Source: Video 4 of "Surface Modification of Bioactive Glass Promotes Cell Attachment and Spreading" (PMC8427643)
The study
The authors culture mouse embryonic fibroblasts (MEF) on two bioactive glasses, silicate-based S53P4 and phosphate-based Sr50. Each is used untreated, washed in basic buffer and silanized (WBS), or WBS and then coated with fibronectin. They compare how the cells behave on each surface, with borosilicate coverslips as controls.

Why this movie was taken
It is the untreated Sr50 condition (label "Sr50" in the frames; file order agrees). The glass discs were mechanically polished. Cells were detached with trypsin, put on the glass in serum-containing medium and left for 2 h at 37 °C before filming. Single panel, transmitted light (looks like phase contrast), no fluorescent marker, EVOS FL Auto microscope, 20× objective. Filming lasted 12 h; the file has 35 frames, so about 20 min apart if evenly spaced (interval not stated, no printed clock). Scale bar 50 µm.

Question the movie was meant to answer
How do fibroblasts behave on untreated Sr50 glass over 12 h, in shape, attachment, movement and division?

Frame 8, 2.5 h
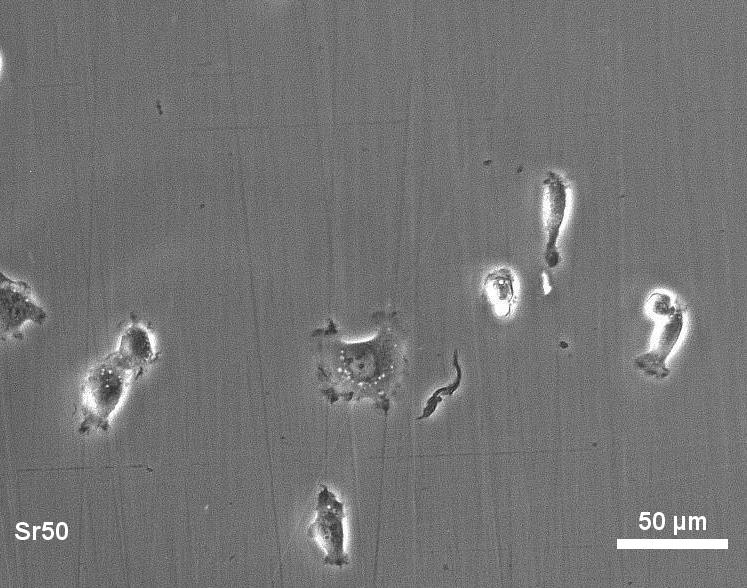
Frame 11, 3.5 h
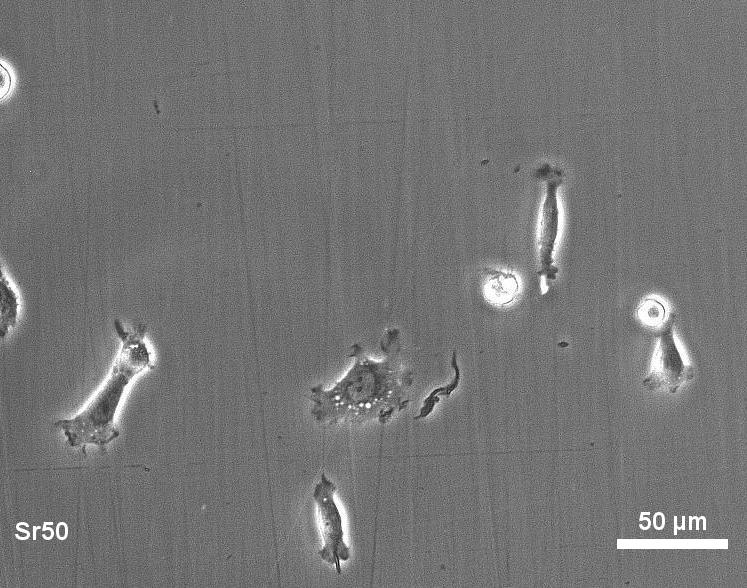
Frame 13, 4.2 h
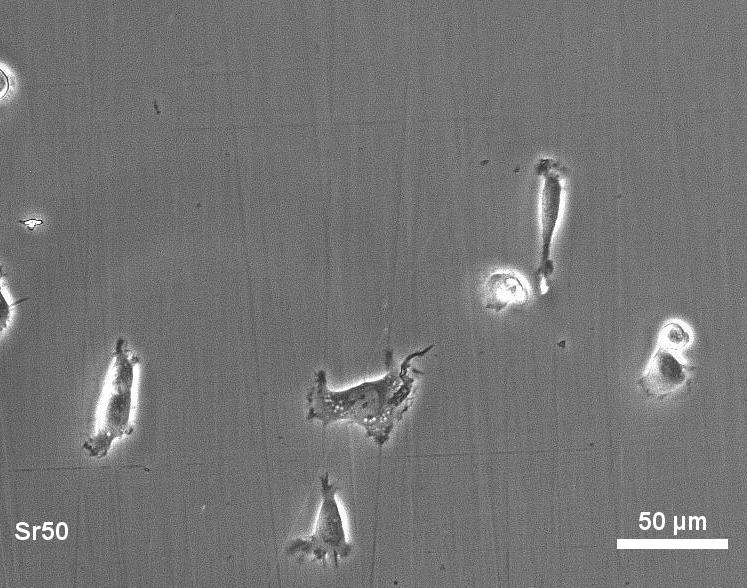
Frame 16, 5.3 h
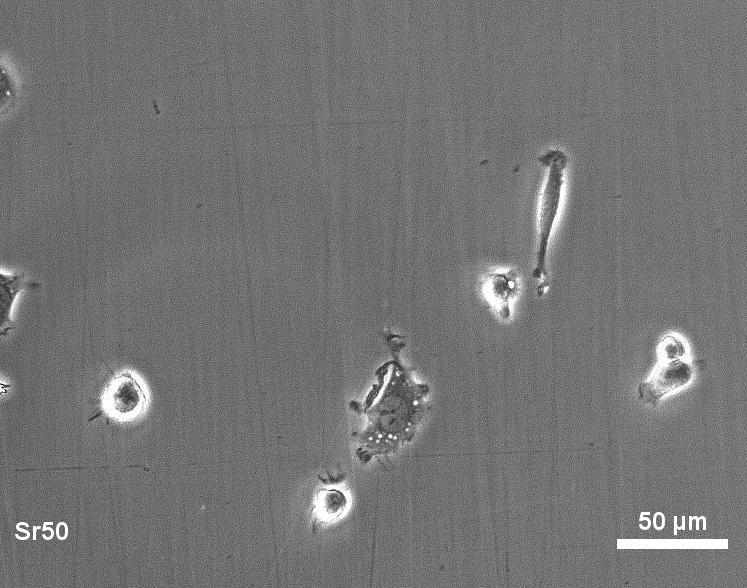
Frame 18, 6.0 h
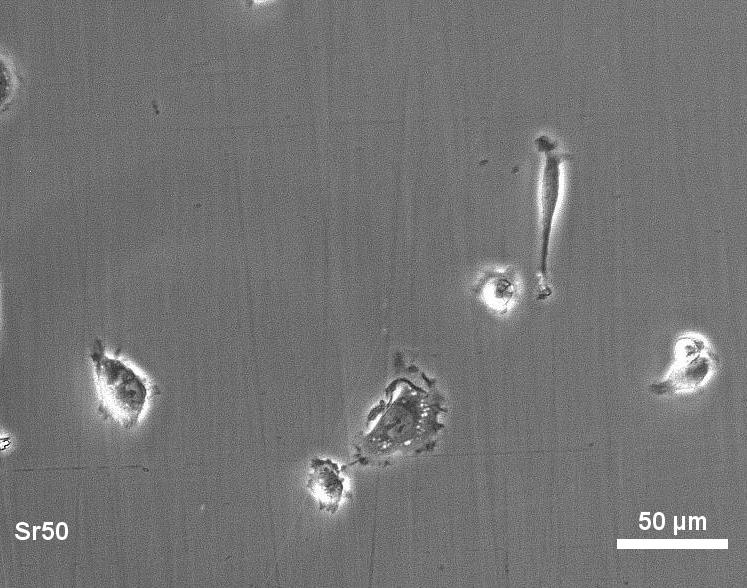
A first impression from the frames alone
Two cells become one body that spreads, rounds and spreads again as a unit. Seen: two distinct cells make contact by 2.5 h, share an elongated outline at 3.5 to 4.2 h, form a single bright round body by 5.3 h and respread as one at 6.0, 8.1 and 9.9 h. Two dark bodies are visible inside at 5.6 and 6.0 h. No second cell leaves afterward. Established: fibroblasts rarely fuse spontaneously, and one cell can enter another in entosis, mainly known from epithelial cells losing matrix contact. Inference: fusion, cell-in-cell entry or stable piggy-back overlap are all possible; weak grip on the glass might favour cells gripping each other. This is the most biologically unusual event, but phase contrast cannot show whether membranes merged.

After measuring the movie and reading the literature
Two fibroblasts share one outline for hours
In one movie, one pair of mouse fibroblasts on a glass they grip poorly drew into a single smooth outline and kept it to the end of filming, but whether they fused, nested or only clung together was not tested and cannot be read from unlabelled images.

The deciding test is missing: without labels, a z-stack or stained untreated Sr50 cells, this movie cannot show whether membranes merged. What follows concerns 1 pair in 1 of 6 movies.

Seen: two fibroblasts are apart at first. Their processes touch at frames 5-7, their bodies abut with a seam at 8-10, and by 13-14 they share one outline holding two dark domains. At 16 they are a smooth ball. At 17-18 two dark bodies and a seam reappear, judged by eye. The body then rounds and spreads to the end, with no clear seam at 24-25 or 29-31.

The one measurement that sets this pair apart is its neck. It is necked in 7 of 7 frames from 8 to 14, then in 0 of 20 from 16 to 35. The right-hand doublet is necked in 7 of those 20 frames. Protrusions also give single cells a neck, so the index is a description, not a proof.

Is one cell missing? Probably not. The respread body covers 4.9-5.4k px, within the pair's 4.9-6.1k and above two sampled single cells (up to 4.0k), and the ball matches the compact right-hand doublet. Against this, the central cell spreads as widely, ball size overlaps that of single cells, and the automatic dark-body count failed on single cells.

Does one outline mean one cell? In 4 of 5 comparison pairs it did not: the right-hand pair, two pairs on Sr50-WBS and two balls on S53P4 all became distinct again. The fifth, a daughter and neighbour on S53P4, was still one sheet when filming stopped, so long sharing is not unique to untreated Sr50.

I therefore favour a tight doublet (about 50%), then fusion (22%), a lost cell (16%) and cell-in-cell entry (10%). That weak grip on Sr50 caused the merging is untested; one event gives no rate.

The nearest paper opened shows embryonic-mouse fibroblasts aggregating and compacting on low-attachment plastic. What remains new is small: one pair that kept one outline while rounding and respreading on phosphate glass. Fusion and entosis are documented for mouse mesenchymal stem cells with ES cells. The passages and all figures examined in the source paper do not report merging, and its staining lacks untreated Sr50.

Next: two cytosolic colours and a nuclear dye, live z-stacks every 2-5 minutes on Sr50 and borosilicate, scoring how many touching pairs mix, enclose or part.

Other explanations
(a) Cell-cell fusion, about 22%. For: 0 of 20 frames necked and a single spreading axis. Against: seam at 17-18, no two nuclei resolved in one cytoplasm, no label; 4 of 5 comparison pairs parted; spontaneous fusion is reported as low-efficiency.
(b) Cell-in-cell entry, about 10%. For: poor matrix grip; pale disc under a dark cap at 31, arc at 34. Against: no vacuole resolved; the edge line also occurs on single round cells.
(c) One cell lost in a roughly 20-min gap, about 16%. For: ball size overlaps single cells and a lost cell would not be seen between frames. Against: two bodies by eye after the first ball; ball mask 4.8k px at 16 and 4.7-5.0k px at 19-21; respread area stays in the pair's range.
(d) Mitosis or failed division, about 2%. Two separate cells were seen to meet, and no division follows.

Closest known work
Nearest: PMC7787963 (opened). Fibroblasts from mouse embryos aggregate on low-attachment plates within 6 h and later compact into spheroids. Same: weak grip, cells drawing together. Differs: many cells, non-adhesive plastic. Left as new: only that one pair on phosphate glass kept one outline while repeatedly rounding and respreading.
PMC5101832 (opened): mouse mesenchymal stem cells with ES cells form heterokaryons or entotic structures; heterotypic, labelled.
PMC4926360 (opened): melanoma-fibroblast fusion; heterotypic.
PMC13147676 (opened): binucleate MEFs mainly by failed cytokinesis (>80%).
PMC7864402 (opened): fibroblasts engulf dead cells, about 1% in 4 h; here the cells are alive.
PMC5505699 (not opened, abstract): mitotic entosis in epithelial cells.

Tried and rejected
Rejected as tests: dark-body count (2-4 in single cells); distance-transform peaks and solidity (miss or match known doublets); threshold 80 sizing (masks break); ball size as a cell count (ranges touch or overlap). Dark edge line as an engulfment boundary (also on single cells). Splicing and drift excluded. Withdrawn from my first report: that every control pair re-separated. One S53P4 pair had not parted by the last frame. The neck index is also not specific to doublets: protrusions give single spread cells values below 0.97 (bottom cell, 5 of 14 frames; top cell, 4 of 7).

